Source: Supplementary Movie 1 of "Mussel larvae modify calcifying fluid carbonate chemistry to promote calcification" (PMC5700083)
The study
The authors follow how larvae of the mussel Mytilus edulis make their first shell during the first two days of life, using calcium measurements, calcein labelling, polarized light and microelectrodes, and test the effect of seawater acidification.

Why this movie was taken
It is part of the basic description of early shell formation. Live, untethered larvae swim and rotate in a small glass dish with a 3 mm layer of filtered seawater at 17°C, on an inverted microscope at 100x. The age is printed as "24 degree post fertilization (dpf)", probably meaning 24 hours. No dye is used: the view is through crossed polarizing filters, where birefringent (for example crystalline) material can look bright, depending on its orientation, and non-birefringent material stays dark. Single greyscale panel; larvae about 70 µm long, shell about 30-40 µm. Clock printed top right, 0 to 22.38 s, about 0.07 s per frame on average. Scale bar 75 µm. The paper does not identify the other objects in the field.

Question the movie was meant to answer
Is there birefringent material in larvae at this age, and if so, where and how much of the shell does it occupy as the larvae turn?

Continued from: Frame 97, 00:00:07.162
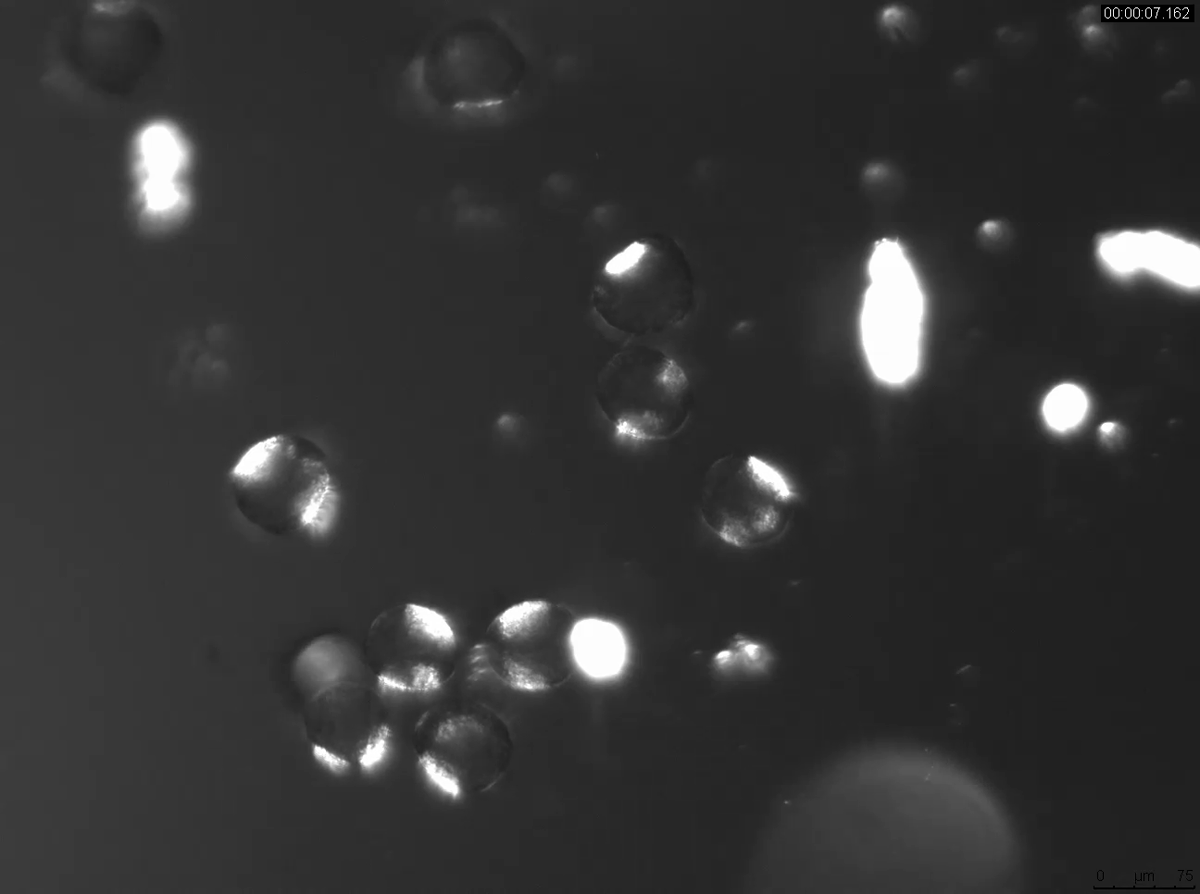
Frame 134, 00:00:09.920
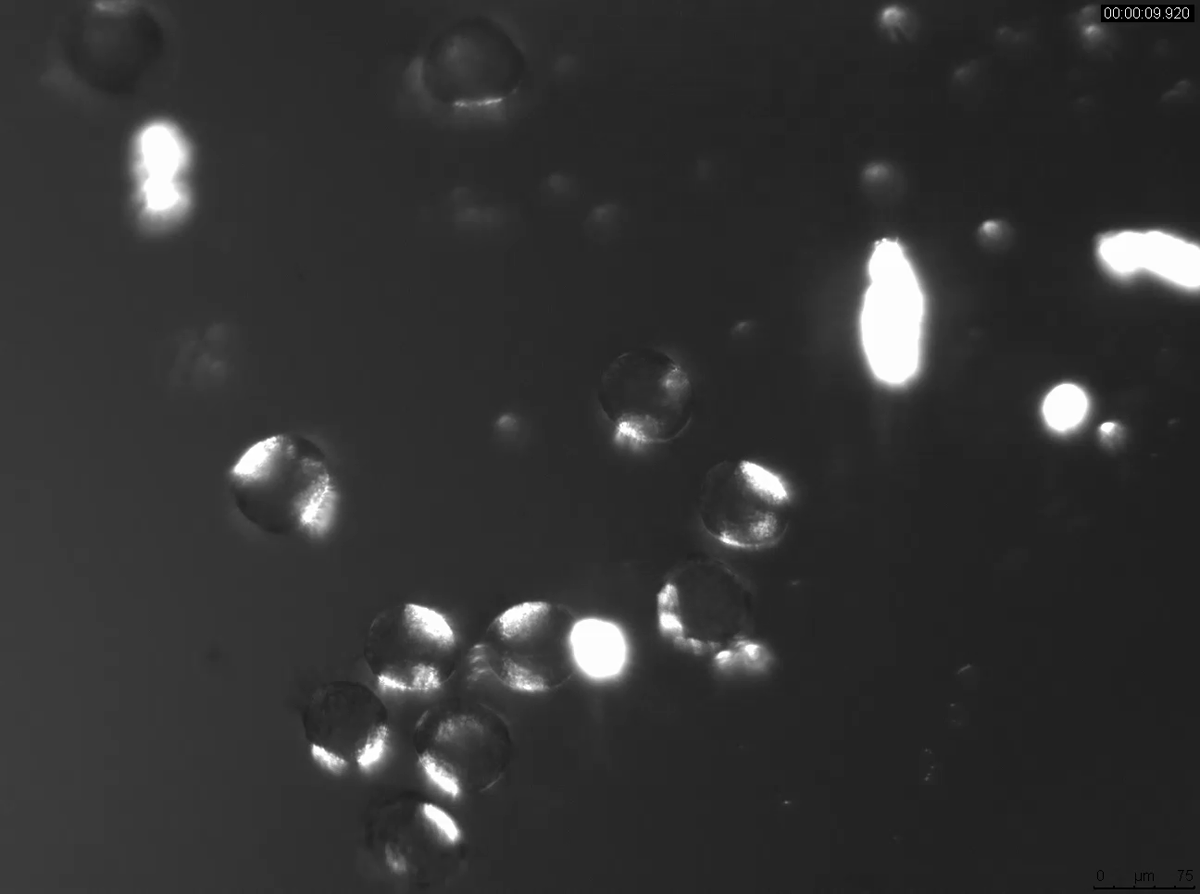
The linked larva breaks free, as its cilia probably overcome whatever held it. Its pivot quickens from about 15° in the first 0.9 s to another 25° in the next 0.4 s. It then detaches and swims past its still neighbour at roughly 250 µm/s, slowing to about 90 µm/s as it comes between another larva and an unidentified bright clump. Crowding or weaker beating could explain the slowing.

While pivoting, its shell region stays a compact oval. Once free, it shows an oval and a streak by 9.0 s, then a beaded arc along about a quarter of its outline. Assuming I have followed one animal, the compact view hid much of this shell's extent. The beads may be crystal domains with different orientations.

The abandoned neighbour keeps its pattern. The former pair's remaining larva rounds the cluster and swims out of the field by about 8.7 s. A larva enters near there from about 9.5 s, perhaps a different animal. Its signal flips from a bright patch on one side to a bright patch on the opposite side within 0.15 s, leaving the first dim and grainy; only a fast roll or turn could do that.

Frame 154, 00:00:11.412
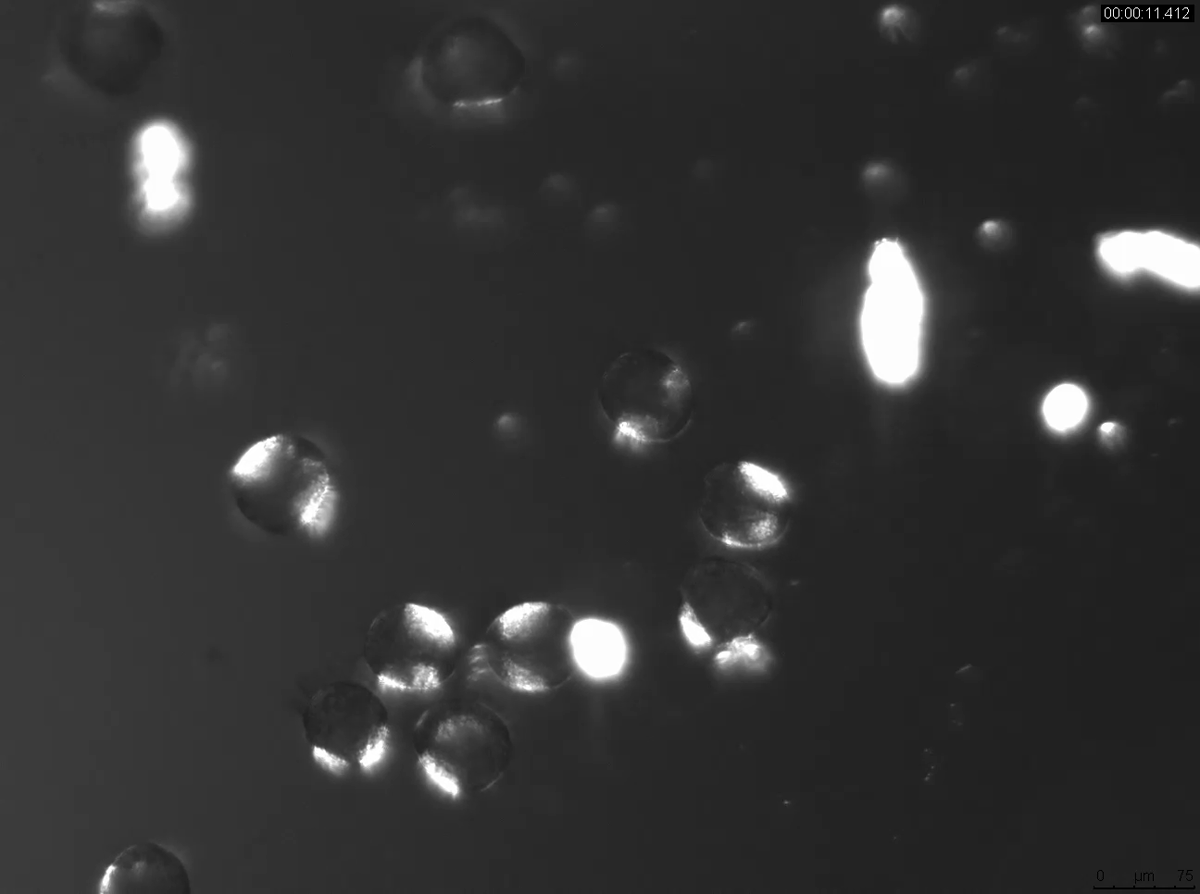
The larva that broke free is stopped again, probably because it is pressed between its neighbour and the bright clump, which could resist its cilia even if they still beat. It shifts only about 15 µm, mostly in the first 0.5 s. In that time its beaded arc shortens to a smooth, compact wedge low on the same side. Once the body settles, the wedge holds for the rest of the interval. A pattern that changes only while the animal moves again points to a small roll or tilt, with part of the arc turned toward extinction or out of view. The clump has stayed unchanged since before this larva arrived, so it is not part of this shell.

Below the cluster, the larva that had just entered swims off at roughly 250 µm/s. Its bright patch broadens and blurs into a block as it leaves focus, so this is no evidence of more mineral. Before it has gone, another larva creeps in nearby, showing a narrow edge streak; the two are visible at once, so they are different animals. The resting larvae keep their patterns.

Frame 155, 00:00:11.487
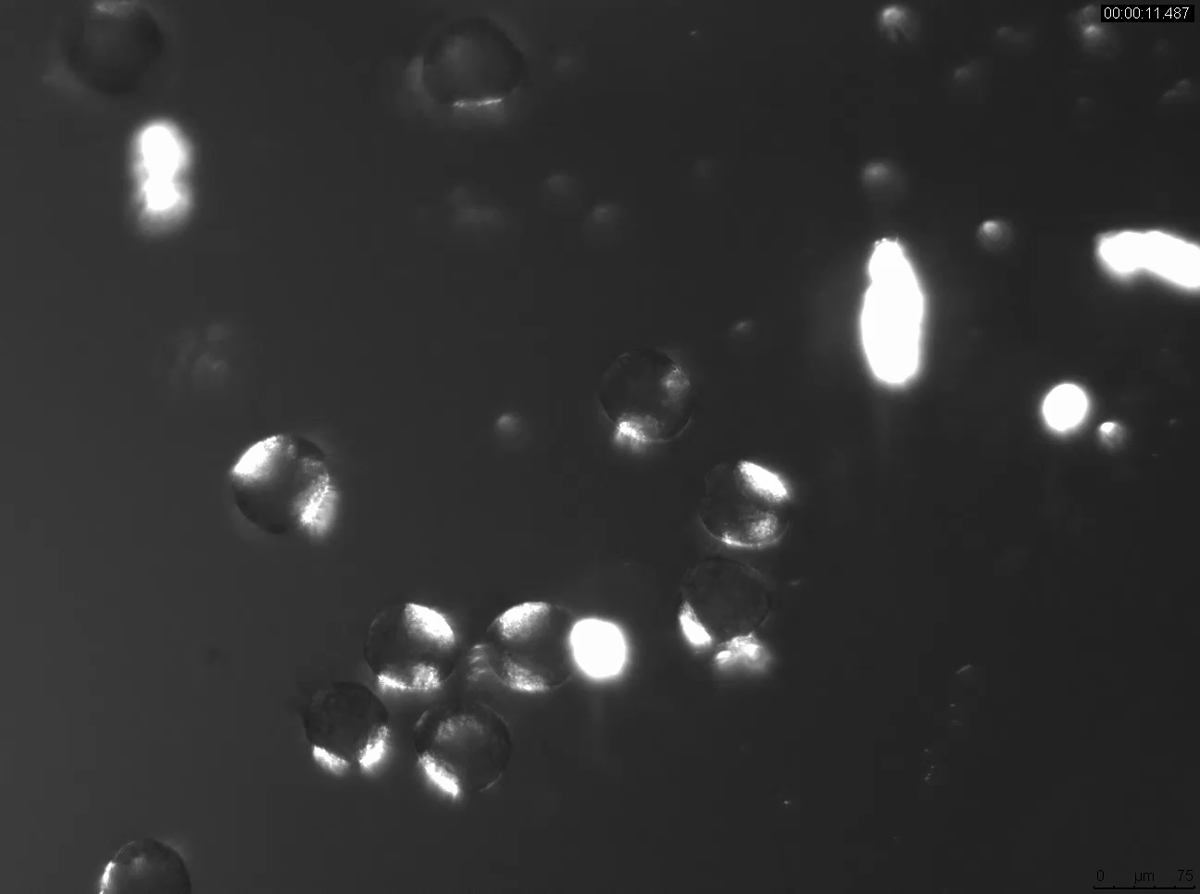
The larvae do not visibly change over these 0.075 s. A larva swimming freely at the 250-400 µm/s seen earlier would cover about 20-30 µm in this time, yet no larva in focus shifts noticeably, so all of them are probably held by contact, by the dish floor, or by weak ciliary drive. Cilia could still be beating, since they are not resolved here and the interval is short.

With the bodies still, every birefringent pattern holds: the formerly linked larva keeps its wedge beside the bright clump, its neighbour keeps one intense patch and one grainy one, and the cluster larvae keep their paired or single patches. This agrees with pattern changes coming from body movement, but it is too brief to add much support, and it says nothing about mineral growth, which would be far slower.

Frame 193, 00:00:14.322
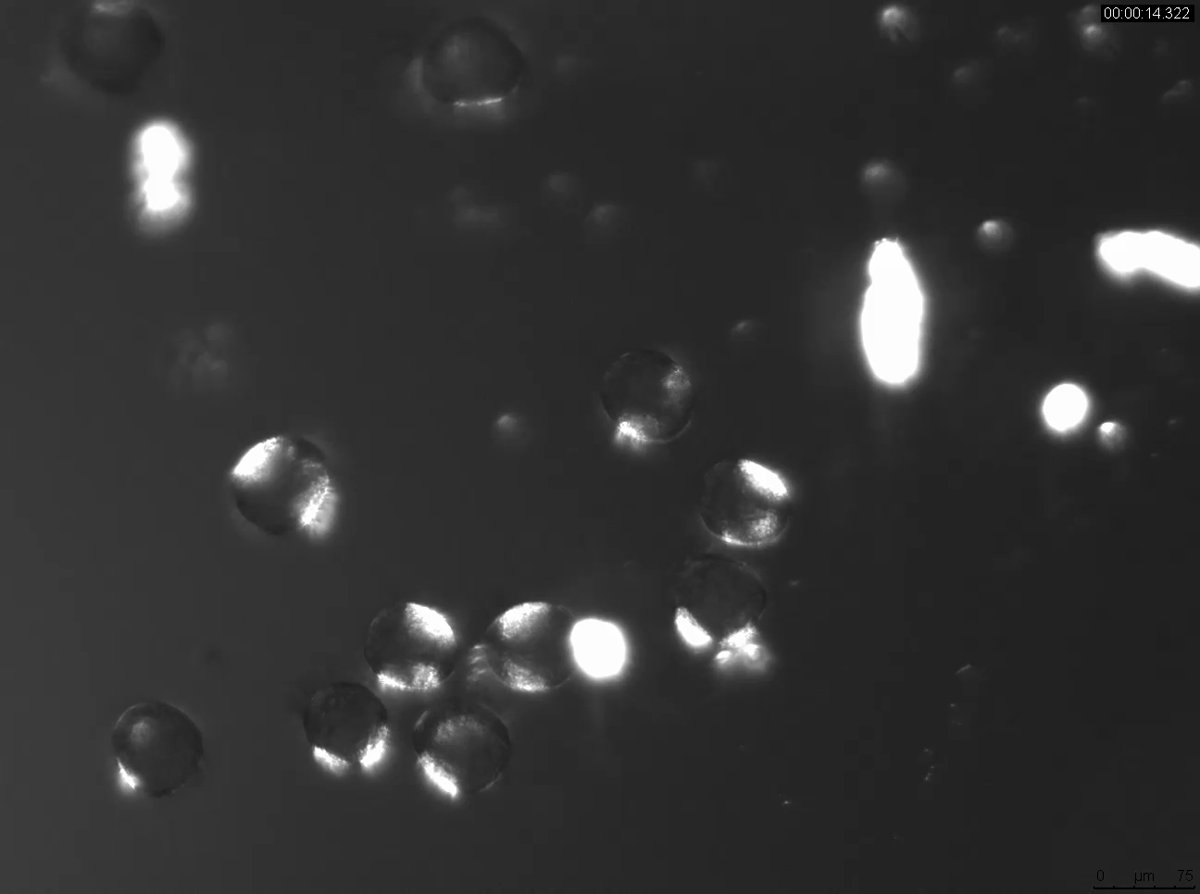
A larva that had crept in at the edge of the field swims toward the cluster on an arc, covering about 110 µm at a fairly steady 40 µm/s. That is roughly a tenth of free-swimming speed, so ciliary drive is probably weak or the dish floor is dragging on it. Its heading swings about 40° and its body turns the same way by a similar amount, keeping the birefringent material on its side, slightly rearward. That is weak support for a shell behind the ciliary band, which is not resolved.

Its edge streak fades to a thin line by about 12.5-13 s, then brightens almost threefold by the end of the interval as a compact patch. The recovery comes as the streak turns about 35° away from its direction at the minimum. Passage through extinction, perhaps with some roll, explains this better than mineral loss and regrowth.

The formerly linked larva shifts only about 5 µm while turning roughly 10°. Its wedge persists, and a bright arm appears between its edge and the clump. The clump was there before this larva arrived, so the arm is probably a second lobe of the shell coming into a brighter orientation or out from behind the clump.

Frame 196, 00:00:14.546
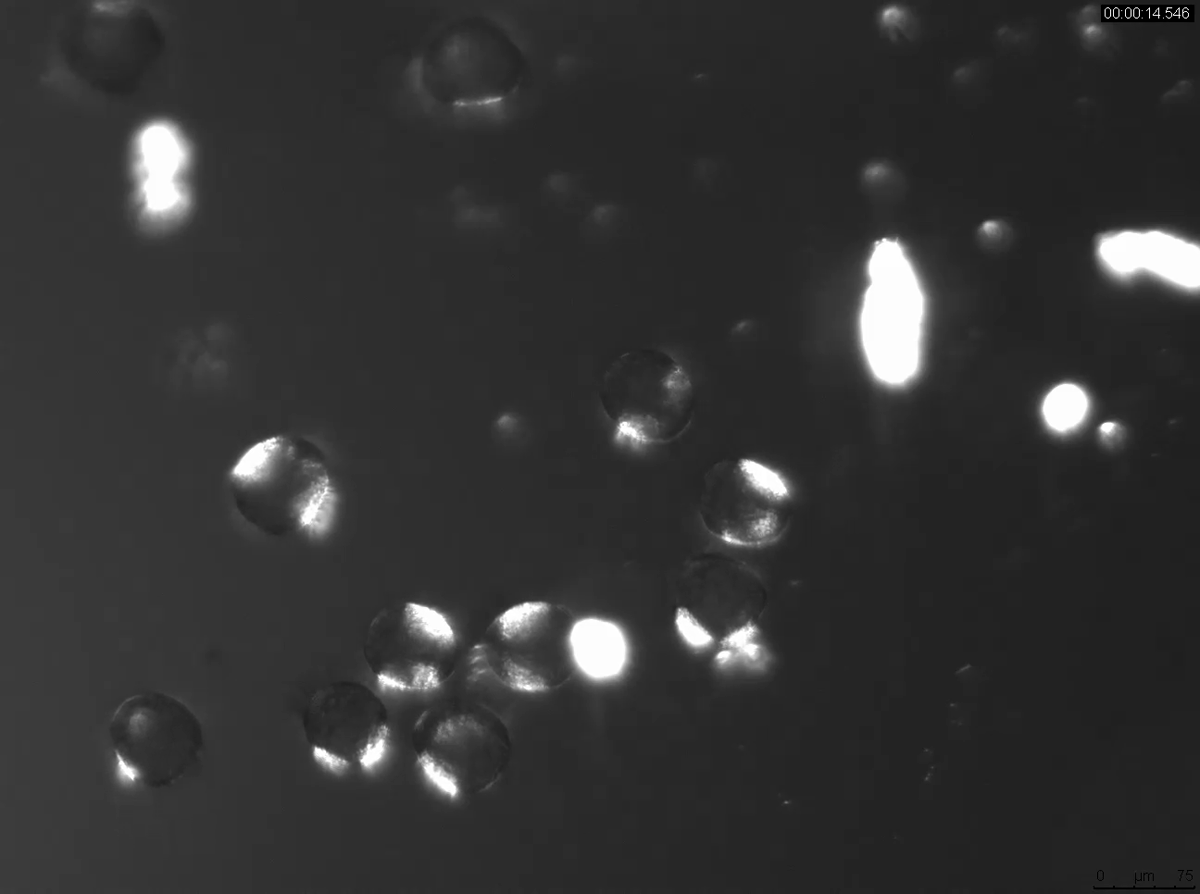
The one larva still travelling keeps gliding, probably under the same weak or hindered ciliary drive. It advances about 7 µm in 0.22 s, roughly 30 µm/s and close to its earlier pace, in small, even steps with no sign of a stop or a burst. Its body turns by no more than a few degrees, and its compact birefringent patch stays on its side, slightly rearward, at about the same size and intensity.

This larva moves without its pattern changing noticeably, so displacement alone does not alter the signal. Its earlier dimming and recovery came while it was turning, which again points to crystal orientation, perhaps with some roll.

The other larvae in focus stay put and keep their patterns, including the paired patches in the cluster and the wedge next to the clump. With no rotation there, this interval cannot show whether the paired patches are two valves or parts of one shell.

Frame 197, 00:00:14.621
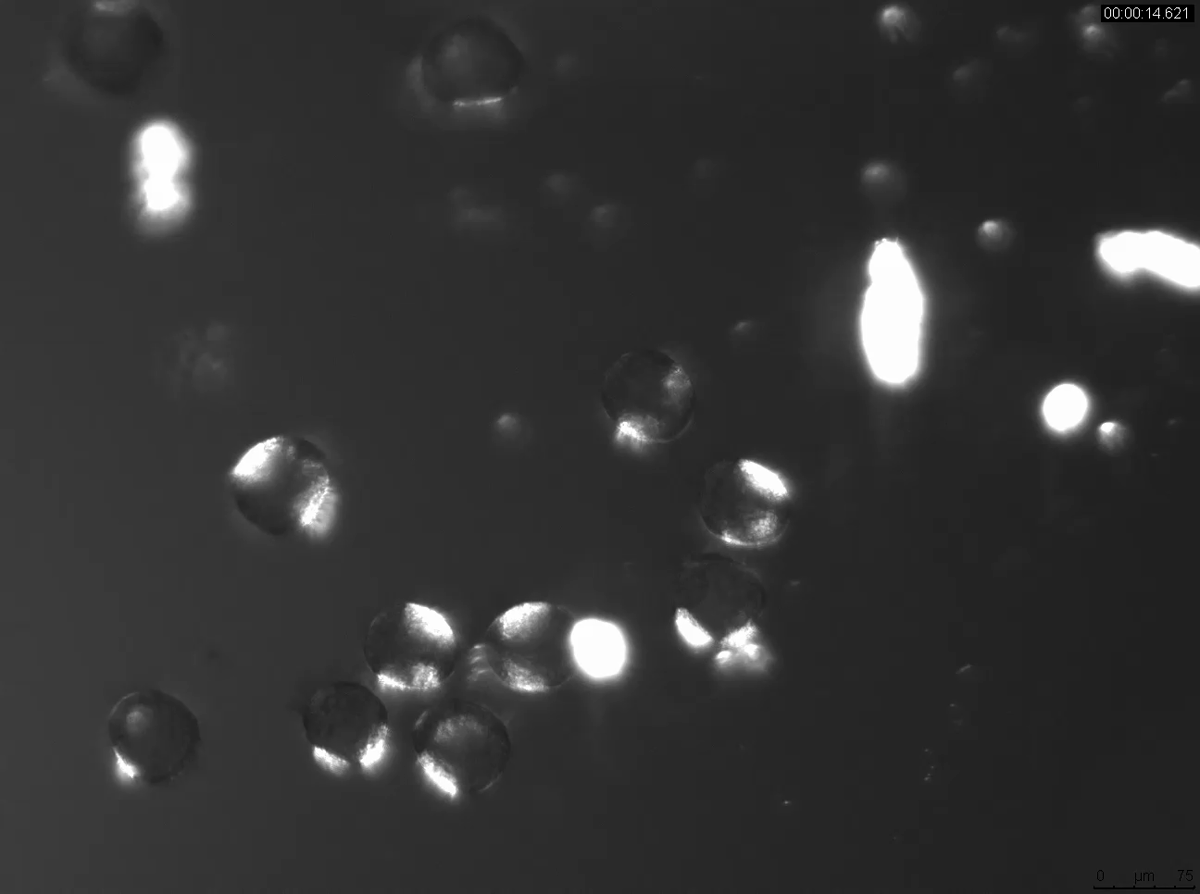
The travelling larva keeps gliding, probably on the same weak or hindered ciliary drive, while its neighbours stay put. It moves about 3 µm in 0.075 s, roughly 40 µm/s, which matches its earlier pace, so nothing suggests that its propulsion has changed. Its body does not visibly turn, and its compact birefringent patch travels with it at about the same size and intensity, as material fixed to the body should. The step is too small to tell whether the shell lies behind the ciliary band.

The other in-focus larvae keep their positions and paired or single patches. Without rotation, this interval cannot separate two valves from parts of one shell, and it is far too short to show mineral growth.

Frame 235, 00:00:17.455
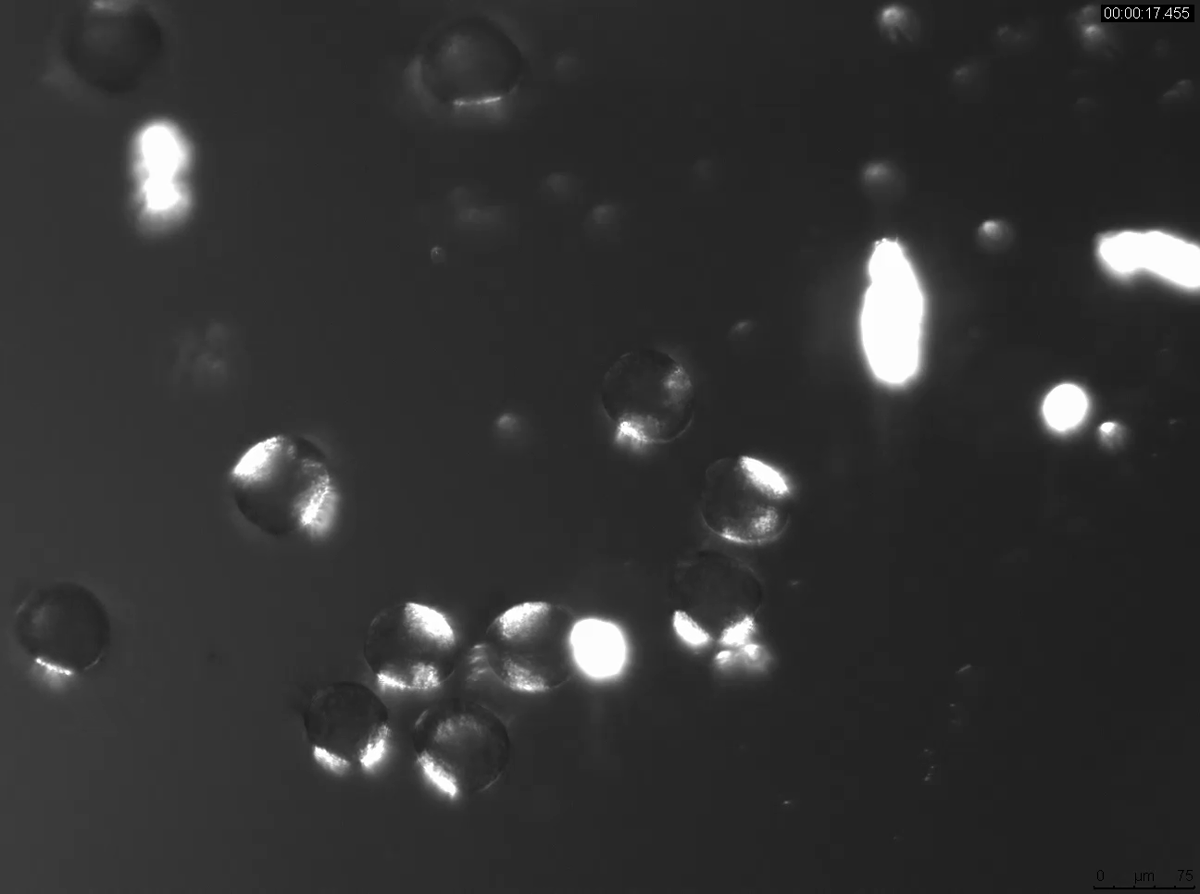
The lone larva keeps gliding away from the cluster, probably on slow or hindered ciliary drive. It covers about 100 µm at 35 µm/s on average, slightly faster in the second half, and no longer looks near contact with its neighbours, so crowding alone cannot explain its slowness. Weak beating or drag from the dish floor remain possible.

Its body turns by about 25-30° and its heading bends by a similar amount the same way. The birefringent patch rotates with the body and stays about 60° from the trailing pole. Its signal keeps rising until about 16.2 s, then falls by roughly a third as the compact wedge narrows toward a thin, straight streak. The streak was dimmest earlier when it lay roughly at right angles to the direction it now approaches, and brightest about midway. That is what fixed extinction directions predict, although a small roll bringing the shell edge-on could add to it.

The larva by the clump and its upper neighbour drift a few micrometres together. The second bright lobe moves with the larva and separates from the stationary clump, supporting the idea that this lobe is shell and the clump is foreign. The other larvae in focus hold their patterns.

